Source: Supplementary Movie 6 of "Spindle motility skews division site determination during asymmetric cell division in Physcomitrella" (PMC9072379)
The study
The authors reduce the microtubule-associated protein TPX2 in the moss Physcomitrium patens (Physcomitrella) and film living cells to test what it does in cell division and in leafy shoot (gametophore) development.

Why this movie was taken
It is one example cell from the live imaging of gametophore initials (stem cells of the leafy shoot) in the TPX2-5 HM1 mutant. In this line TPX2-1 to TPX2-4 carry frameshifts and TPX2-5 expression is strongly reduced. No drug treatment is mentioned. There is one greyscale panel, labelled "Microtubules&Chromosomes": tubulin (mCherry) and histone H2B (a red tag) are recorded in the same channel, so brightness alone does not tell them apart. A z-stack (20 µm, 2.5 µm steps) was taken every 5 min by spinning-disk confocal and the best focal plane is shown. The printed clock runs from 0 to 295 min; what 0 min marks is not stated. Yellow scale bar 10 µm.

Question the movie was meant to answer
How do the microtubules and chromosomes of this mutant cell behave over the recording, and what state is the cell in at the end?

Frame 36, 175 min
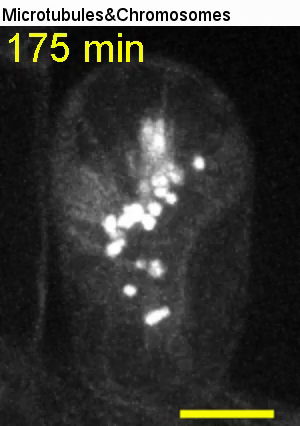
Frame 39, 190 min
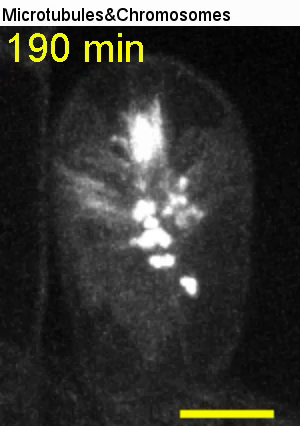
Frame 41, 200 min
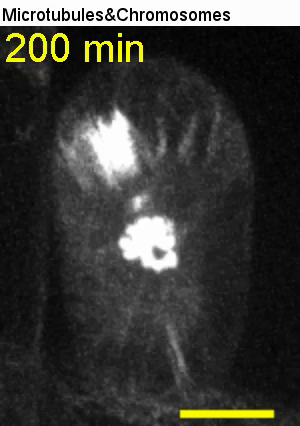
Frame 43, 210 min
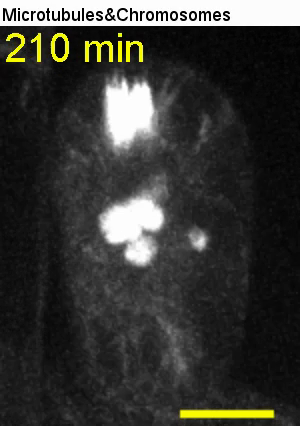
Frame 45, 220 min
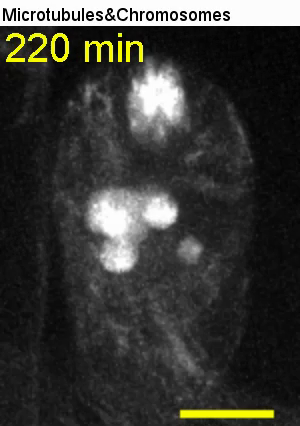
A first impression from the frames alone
A phragmoplast-like microtubule array builds, matures and is dismantled away from the chromatin, with no daughter nuclei on either side. Seen: a tipward cone at 165 min becomes a streaked bundle (175-185), then a saturated block of parallel strands (190-210) several µm from the chromosomes. It becomes two blocks by 225 and is mostly gone by 235-240. Established: a phragmoplast normally forms from the anaphase midzone between separating chromosome sets. Inference: mitotic exit alone, acting on already bundled antiparallel microtubules, may trigger phragmoplast-like assembly without segregation, nearby chromatin or normal TPX2. The two-colour TPX2-5 knockdown cell cited in the notes shows a similar sequence, so this may be a repeatable failure mode. Array identity is inferred from shape and timing, because tubulin and H2B share one channel.

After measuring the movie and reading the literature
Division-wall machinery forms despite failed chromosome separation
In two moss cells with collapsed spindles, a microtubule array resembling the machine that lays down a new wall forms beside or among chromosomes that were not seen to separate into two groups; in the cell studied here it is then lost at the tip while one lobed nuclear mass remains.

The decisive tests could not be run: there is no midzone, polarity or cell-plate marker, and only one plane of each z-stack is shown. An axial-profile search found no midzone, though most frames saturate. What follows is a reading of shape, timing and one two-colour counterpart.

The cell enters mitosis, fails to keep a spindle and scatters its chromosomes. From 165 min a cone of fibres stands on a chromosome cluster and points to the tip; by 185-190 min there is a strong central bundle and a weaker one on the left. At 195 min the central bundle is still connected to the chromosomes. Around 200 min two things happen together: the chromosomes draw into one ring and the bundle becomes a separate block about 6 µm long. The in-plane gap to the main chromatin is 4.0 µm at 200, 1.2 at 205 and 8.6 at 225 min. The block opens into two lobes from 215 min, reaches the tip cortex by 230 and is gone by 235-240, leaving one lobed nuclear mass.

The observation is real, but its first half needs correcting: the array begins on chromatin and lies away from it only later. The early cones are most simply half-spindles or spindle arms. I read the later block as phragmoplast-like because of its timing with nuclear re-formation and its opening along the fibres. Against this, its area rises only to 210 min and then falls, and at 215 min it tapers toward the chromosomes, as a one-sided array would.

The best support is the two-colour collapse cell in Supplementary Movie 7, the only other one in the four movies opened. A tubulin block first contains histone signal (720 pixels at 136 min), loses it by 142 min, grows more than fivefold in area and hollows, with the nuclei in view on one side. That makes 2 of 2 collapse cells. Faint histone signal on the far side at 140-144 min means a small second chromosome set is not excluded.

The paper reports spindle collapse with cytokinesis failure and multinucleation for this movie (counts in Fig. 5b), and the authors mention abnormal phragmoplasts in RNAi cells in review. I found no description of the one-sided array. The nearest result is in the same moss: kinetochore-depleted cells form phragmoplast-like arrays whatever the severity of missegregation and can then fail cytokinesis. What is left as new is the one-sided array in two collapse cells. That mitotic exit suffices without chromatin or TPX2 goes beyond the data.

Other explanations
(a) Persistent half-spindle or multipolar spindle arm: likely for the 165-185 min cones (about 60%); about 15% for the 200-225 min block. For: no midzone, tapering axial profile at 215. Against: detached from main chromatin, persists as nuclei re-form, opens into lobes. 
(b) A phragmoplast between two chromosome sets, the second out of the displayed plane: about 20% for Movie 6. For: one plane of a 20 µm stack, chromosomes drop in and out of view, faint H2B right of and below the array in Movie 7 at 140-144 min. Against: no second nucleus tipward in any frame to 295 min. It overlaps the main reading on array identity. 
(c) The block contains chromatin: about 5%. It is fibrous and vanishes in 10-15 min; the Movie 7 counterpart has 0-2 H2B pixels from 142 min. 
(d) Focus or display artefact creating the array: under 3%, as it is followed through more than 12 frames. The tipward migration, lobes and area changes could partly be plane switching. 
(e) Interphase-type apical array (gametosome-like): under 5%, given block shape and brightness.

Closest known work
Nearest: PMC6433463 (opened, passages; same moss). Kinetochore-depleted cells form phragmoplast-like structures 'in every cell, regardless of the severity of chromosome missegregation', with broad fuzzy overlaps, no cell plate and failed cytokinesis when lagging chromosomes persist. Same: phragmoplast-like array after bad segregation, then failure. Differs: there it follows chromosome segregation with laggards. Left as new: a one-sided array in 2 collapse cells with no two-set separation in view. 
PMC7567738 (opened, passages): wheat-rye meiocytes without a bipolar or central spindle; phragmoplast from 'interpolar' microtubules generated by kinetochores. Same: phragmoplast without a normal midzone. Differs: fixed meiocytes whose chromosomes are distributed. 
PMC4909807 (opened): phragmoplast after chromatid segregation; weak match. 
PMC5371999 (review, opened): phragmoplast begins upon chromatid separation; cites Bajer and Mole-Bajer 1986 on Haemanthus cell fragments, which I could not find or read, so a lead only. 
PMC2728542 (opened): checkpoint proteins and phragmoplast midline; not the same event.

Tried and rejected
Midzone by axial profiles: none resolved; most frames saturate and no positive-control movie was measured the same way, so uninformative. Septum after 235 min with raised gamma: only strands around a dark vacuole-like region, no clear new wall, without a membrane marker. Sustained expansion in Movie 6: not supported by area. The multipolar cell in Movie 7 as a further case: rejected, chromosome masses lie on both sides of its phragmoplast. Movies 3, 4 and 5: no further collapse cell seen. Searches for ectopic or chromosome-free phragmoplasts, Haemanthus fragments and chromosome-free furrows gave no closer open paper.

